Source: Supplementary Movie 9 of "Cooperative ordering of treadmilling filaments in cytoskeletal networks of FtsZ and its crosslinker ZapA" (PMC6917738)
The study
The authors rebuild part of the bacterial cell division machinery outside cells. Purified FtsZ (a tubulin homolog), its membrane anchor FtsA and the FtsZ-binding protein ZapA are placed on a flat supported lipid bilayer with ATP and GTP, and filmed by TIRF microscopy to test how ZapA affects FtsZ filaments and their large-scale patterns. There are no cells in the movie.

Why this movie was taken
It is the single-molecule experiment on ZapA. A small amount of ZapA labelled with Cy5 is mixed into unlabelled ZapA, so that individual labelled molecules can be seen as spots, in the presence of 1.5 µM Alexa488-FtsZ. Single panel, two colours: cyan is taken to be the FtsZ filament network and magenta the ZapA-Cy5 spots (colours inferred from the related figure). The total ZapA concentration is not stated for this movie. 100 frames, with a printed clock from 0.0 to 49.5 s, so about 0.5 s apart. Scale bar 10 µm.

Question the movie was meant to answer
How do individual ZapA molecules behave on membrane-bound FtsZ filaments, and how long does each one stay?

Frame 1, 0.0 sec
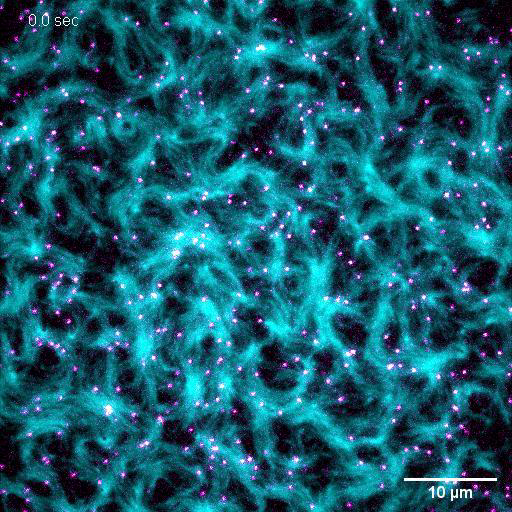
FtsZ, the bacterial tubulin homolog, polymerises with GTP into polar protofilaments, and FtsA, which binds the bilayer through an amphipathic helix, tethers them to the membrane. In earlier reconstitutions these filaments treadmill: subunits join at one end and leave at the other after GTP hydrolysis, so a filament's position can shift while each subunit stays put. ZapA, known from other work to be a tetramer able to bridge neighbouring filaments, should align them into bundles. The experiment asks whether a ZapA molecule stays as a lasting clamp, moves with the filaments or binds only briefly. Only a few ZapA carry Cy5, so spots sample its behaviour, not its total amount.

FtsZ has already assembled into a membrane-wide network of curved, branching and merging bundles, with a few small rings and filament-poor gaps between them. The streams are far wider than one protofilament, so each must contain many. ZapA-Cy5 appears as scattered, separate spots, many on bundles or along their edges; the brighter ones may hold several dyes or unresolved neighbours. Some spots lie in the gaps, perhaps on sparse filaments or stuck nonspecifically to the surface. One frame cannot show treadmilling or how long any ZapA stays.

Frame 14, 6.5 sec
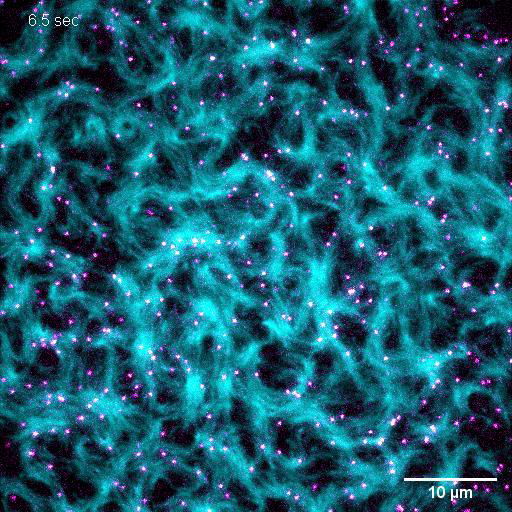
ZapA is binding FtsZ bundles briefly, while the network it decorates persists. Most ZapA-Cy5 spots are replaced within about a second or two, including the very bright one on a lower-left bundle, yet their overall density stays similar. Bleaching or blinking could end some spots, but bleaching alone would not supply new ones, so labelled ZapA is probably exchanging with the solution near steady state. Spots do not form obvious tracks along the bundles, which argues against ZapA being carried far with them. A few sites are occupied at both ends of the interval, through either longer stays or rebinding.

Spots in the gaps turn over too, so most are not permanently stuck, as I had suggested they might be. The main FtsZ streams and rings keep their layout, with only modest local reshaping. Treadmilling could continue inside them unseen, since uniformly labelled bundles hide subunit exchange. Many short-lived ZapA bridges could together keep filaments aligned without locking them.

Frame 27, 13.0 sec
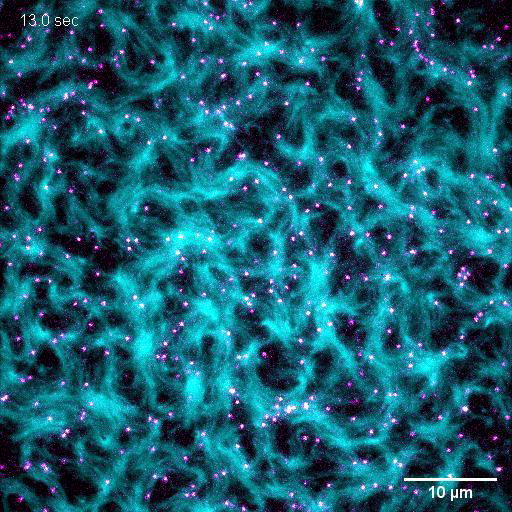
ZapA keeps exchanging rapidly on an FtsZ network that outlasts each visible binding event. Most Cy5 spots have no match at the same site about a second later, so typical visible stays are probably around a second or less, at the short end of my earlier estimate. Bleaching could shorten some of them, but the similar spot density shows that labelled ZapA keeps arriving from solution.

Small groups of spots appear together and are mostly gone a second later, along a bundle below the large central gap and in a filament-poor gap to the right. Chance could produce them. Across the field ZapA still favours filaments: the FtsZ-densest areas carry several times more spots than equal areas of the emptiest gaps. ZapA also stays longer there, while gap spots are usually gone by the next frame. This is what specific binding to filaments should give, with the gap spots as briefer contacts with the surface or with sparse filaments.

The main FtsZ bundles and upper-left ring persist, and a hooked free tip at lower right keeps the curl it had at the start. Filaments may turn over inside these structures while the wider architecture holds.

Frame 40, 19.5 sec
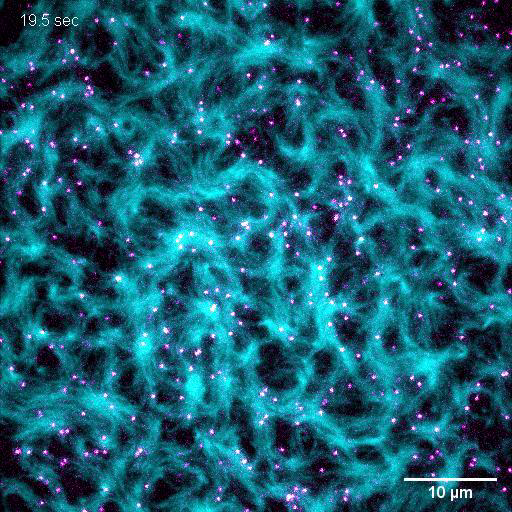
ZapA continues to bind and leave within roughly a second, and its spot density is about the same after another 6.5 s. This fits continued supply from solution, with no sign that labelled ZapA is accumulating or being depleted. Because samples a second apart already show mostly new spots, they give only an upper range for typical stays; a residence time needs single-site traces corrected for bleaching.

Close groups of Cy5 spots recur briefly at different places, both on bundles and in filament-poor gaps, as chance arrivals would. A few single spots behave differently: in the upper right and at lower left, individual spots hold one point without a break from 13.0 to 19.5 s. These could be ZapA bound at several points, small aggregates or molecules stuck to the surface. Their survival also shows that not every Cy5 spot bleaches within a second or two.

The FtsZ scaffold keeps its main streams, gaps, hooked free tip and the U-shaped bend beside the upper-central gap, all present from the start. Alignment therefore outlasts any typical visible ZapA stay, as expected if many transient crosslinks share the work, though without a ZapA-free comparison this movie cannot show that ZapA causes it.

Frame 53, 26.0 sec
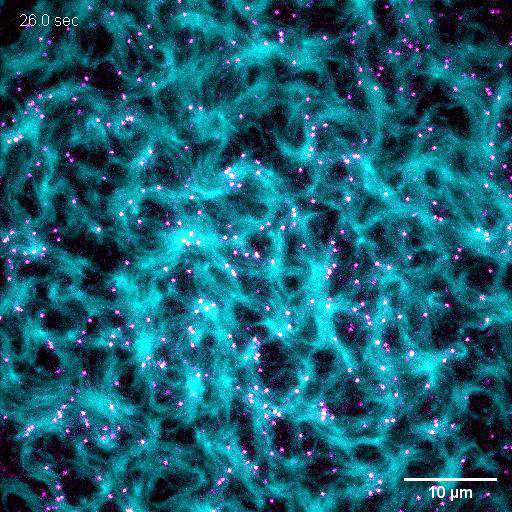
ZapA turnover continues at a similar spot density: most Cy5 spots are replaced within a second, with no progressive depletion. A small minority instead hold one point through the whole interval without drifting, including single spots in the upper right and lower left. They are too few to represent typical ZapA, and could be aggregates, stuck molecules or unusually well-anchored ZapA.

One dense group of spots with a diffuse haze appears in a filament-poor gap at upper right at 24.0 s, has thinned a second later and is gone by 26.0 s. That is too brief for a stable deposit. Chance arrivals or a loose cluster touching down would fit, and blur from mobile molecules could add the haze.

FtsZ is remodelling slowly at its edges while its main bundles and U-shaped bend hold. In the upper-central gap, beside the U-bend, a thin hooked strand becomes clearer, probably because filaments grow or bend into the space. Some gap spots may therefore sit on sparse filaments too faint to resolve. At 26.0 s, neighbouring ZapA spots line the side of the U-bend; this is consistent with filament binding, but they are simultaneous spots, not one molecule's track.

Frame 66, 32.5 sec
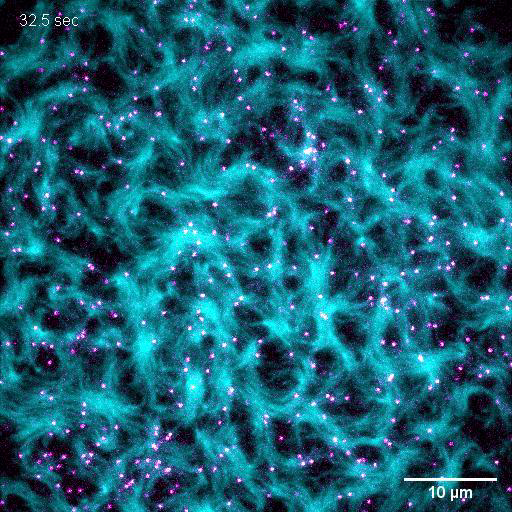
ZapA keeps exchanging over a lasting FtsZ scaffold: most Cy5 spots are replaced between samples about a second apart, at a broadly similar overall density. One exception is a small curled bundle at lower left, where a ZapA spot keeps the same point in every frame from 26.0 to 32.5 s, joined by brighter neighbours near 30.5-31.5 s that then leave. Unbroken occupancy at one point makes a long stay, or a small stuck cluster, more likely than repeated rebinding, so I set aside lasting sites too readily.

Elsewhere, a dense ZapA group with diffuse haze appears at the U-bend by 32.5 s, absent a second earlier. It spans the bundle and the adjoining gap, as a small aggregate or a burst of mobile molecules might, though a chance crowd is also possible. Another crowd of spots forms in the sparse lower-left region, about twice that area's usual number, so momentary crowding can occur away from dense FtsZ.

FtsZ keeps its main streams and U-bend. The thin hooked strand in the upper-central gap strengthens further, so filaments are still slowly spreading into that space while the surrounding bundles hold.

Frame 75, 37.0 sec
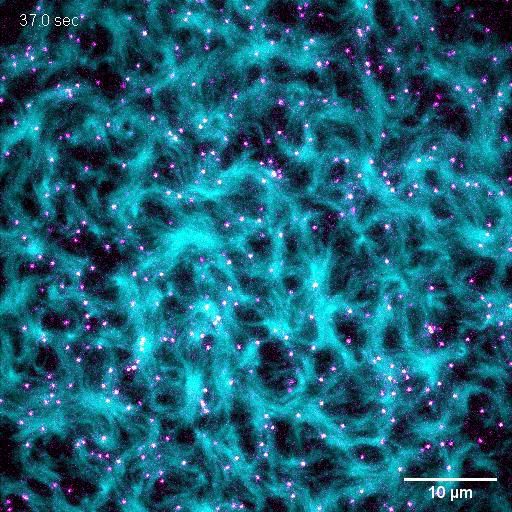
ZapA exchange looks fast even at the movie's own 0.5 s spacing: most Cy5 spots change between successive frames while roughly a third reappear at the same site, so typical visible stays are probably below a second, uncorrected for bleaching. The dense hazy ZapA group at the U-bend falls to about half within 0.5 s and is back to the usual number within a second, which argues against a stable deposit. The lower-left crowd thins unevenly over about 4 s, with a brief refill at 35.0 s, as its individual spots change.

The small lower-left curl keeps its ZapA spot at the same point in every frame of this interval. A long-lived, perhaps stuck, molecule or cluster explains this better than repeated rebinding. In contrast, lasting spots in the sparse lower-left region and the upper right disappear by about 34.0 s and 37.0 s, so even long stays end.

By 37.0 s, several ZapA spots line up along a dense FtsZ bundle left of centre, absent a second earlier. This fits binding to filaments, though chance could align them. FtsZ's main streams and U-bend hold, with only slight local changes.

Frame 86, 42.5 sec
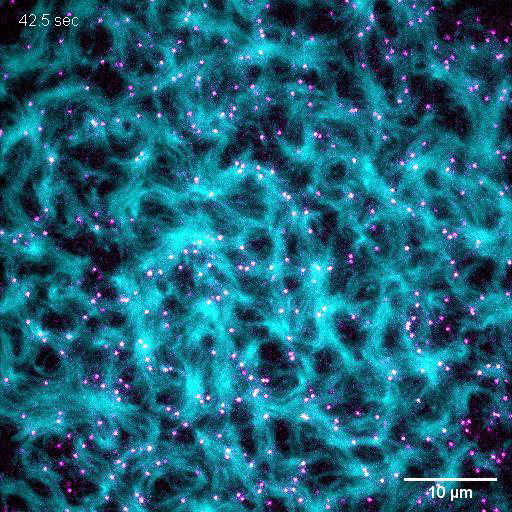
ZapA continues its rapid exchange, and one FtsZ junction at lower right shows how a lasting structure can be served by changing molecules. Several Cy5 spots sit on this star-shaped meeting point of bundles at 38.0 s, fewer at 39.0 s, and a fresh group at 40.0 s. A couple on its lower side seem to remain at 40.5 s, but few are left by 41.5 s. Repeated arrivals fit binding to densely packed filaments, though chance grouping remains possible.

ZapA also crowds where FtsZ is sparse: a band of spots below the junction at 40.5 s largely disperses within a second, and by 42.5 s others line the edge of the gap above it and gather in the dark gap at far lower right. Faint filaments or brief surface contact could explain these, so not every spot can be counted as a crosslink.

The junction, main streams and U-bend hold with only slight edge changes, and labelled ZapA shows no sign of running out.

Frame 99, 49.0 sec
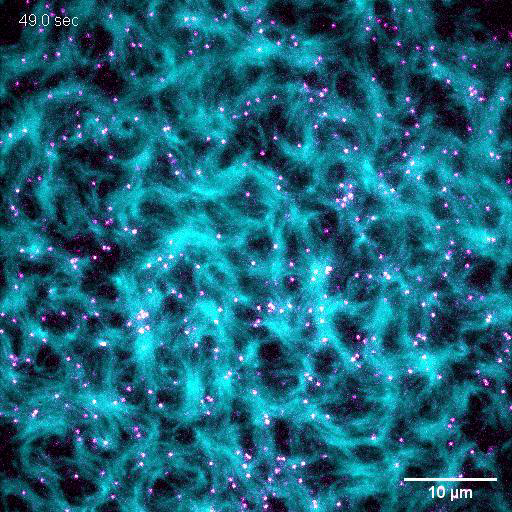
ZapA is still exchanging within about a second at a similar spot density, so labelled molecules keep coming from solution with no sign of depletion as the movie nears its end. Around the lower-right FtsZ junction, ZapA groups appear on different bundles in turn: on the left limb of an arched bundle at 43.5 s, along a bundle below it at 46.0 s and at a pointed bundle tip at 47.0 s. Each is largely gone or rearranged a second or two later. ZapA molecules visit these filaments rather than staying with or travelling along them.

The sparse gap at far lower right loses its crowd after 42.5 s, regains spots and haze at 46.0-47.0 s, then mostly clears. Repeated loose contact with the surface or unseen filaments would fit.

FtsZ keeps its arch, junction and main streams; only faint filaments seem to spread into part of a gap below centre. The scaffold outlasts typical visible ZapA stays many times over, consistent with collective, transient crosslinking, although bridging itself is not resolved here.

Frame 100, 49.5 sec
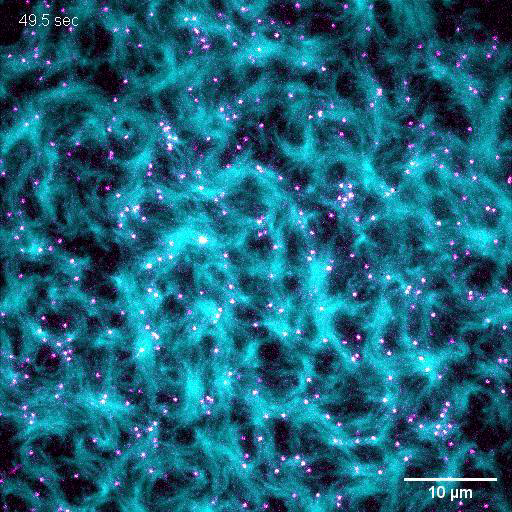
ZapA swaps most of its visible molecules even within this last 0.5 s, while a minority stay put, which supports typical visible stays near or below a second. A row of ZapA-Cy5 spots on an arc above the upper-central gap is mostly gone, and a tight group left of that gap has grown from about two spots to several. On the dense arched bundle left of centre, about four spots keep their places along its left flank, as expected for molecules held on filaments for at least one frame interval, while a very bright spot newly appears on its crest, perhaps several dyes or ZapA together. A cluster right of centre also largely persists, so not every crowd disperses within 0.5 s.

FtsZ shows no clear change, as expected over so short a time. Its filaments probably stay aligned through many brief ZapA contacts, though the movie shows binding and turnover, not bridging itself.

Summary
FtsZ protofilaments, tethered to the bilayer by FtsA, form a network of curved, merging bundles that is already assembled at 0.0 s. ZapA, known from other work as a tetramer that can bridge filaments, visits this network briefly. From 0.0 to 49.5 s, most ZapA-Cy5 spots are replaced between samples about a second apart, yet some 350-380 are visible at any time. Labelled ZapA therefore probably exchanges with the solution near steady state. ZapA favours filaments: the FtsZ-densest tenth of the area carries about 22% of spots, the sparsest tenth about 4%. Groups of ZapA appear and disperse, as below the large central gap at 13.0 s, at the U-bend at 32.5 s and around the lower-right junction from 38.0 to 47.0 s.

FtsZ keeps its main streams, U-bend and hooked tip throughout, while filaments slowly spread into some gaps, most clearly the upper-central one. Faint brightness fluctuations seem to drift along many bundles at some 60-80 nm/s, near the 55-60 nm/s reported for treadmilling FtsZ filaments (PMC5979038). Treadmilling therefore probably continues inside the lasting pattern, though this evidence is tentative. Many brief ZapA contacts could together keep filaments aligned, but this movie shows neither bridging nor a ZapA-free control.

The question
The movie answers most of it. Individual ZapA molecules bind briefly, stay in place and leave, without obvious tracks along FtsZ bundles. Corrected for chance overlap, about 35% of spots are found again after 0.5 s, 21% after 1 s and 12% after 2 s, so typical visible stays are below about a second. In the study's companion movie of single FtsZ molecules with ZapA, also at 0.5 s spacing, about 87% are found again after 0.5 s and 57% after 2 s. ZapA thus seems to turn over faster than the filament subunits it binds. Bleaching is unlikely to explain this: new spots keep arriving, some spots last over 30 s, and in the companion ZapA bleaching movie half the signal returns in about 1.2 s. An exact residence time still needs traces at several frame rates, since stays shorter than a frame are missed or undercounted. Spots in filament-poor gaps mean that not every event can be assigned to FtsZ.

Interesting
1. ZapA stays longer where FtsZ is dense: corrected for chance, about 53% of spots are found again after 0.5 s in the densest tenth of the area, against 17% in the sparsest. ZapA may hold on better when it can grip neighbouring filaments or sit beside other ZapA. High-speed atomic force microscopy fits this, with stays of 0.34 s on single protofilaments, 0.66 s on double ones and 3.8 s on double ones beside other ZapA (PMC12216130). I am confident of the pattern and moderately sure of the cause; quick rebinding could mimic it. A dimer-only ZapA that cannot bridge would test it.

2. A few ZapA spots hold one point for 15-32 s, such as one in the upper right from 5.0 to 36.5 s and one on a lower-left curl from 22.0 to 37.5 s. They occur on dense and sparse FtsZ, so they may be aggregates or surface-stuck molecules. I am sure they exist, not what they are. Leaving out FtsZ and counting dyes per spot would help. The brief groups, by contrast, are no more frequent than chance predicts.

3. FtsZ gradually fills the upper-central gap: a thin hooked strand, barely visible at first, strengthens mainly between 20 and 40 s and remains at 49.5 s. Filaments may be growing in or bending away from neighbouring bundles. I am confident of the change, not the route. Following single FtsZ molecules at the gap edge would distinguish them.

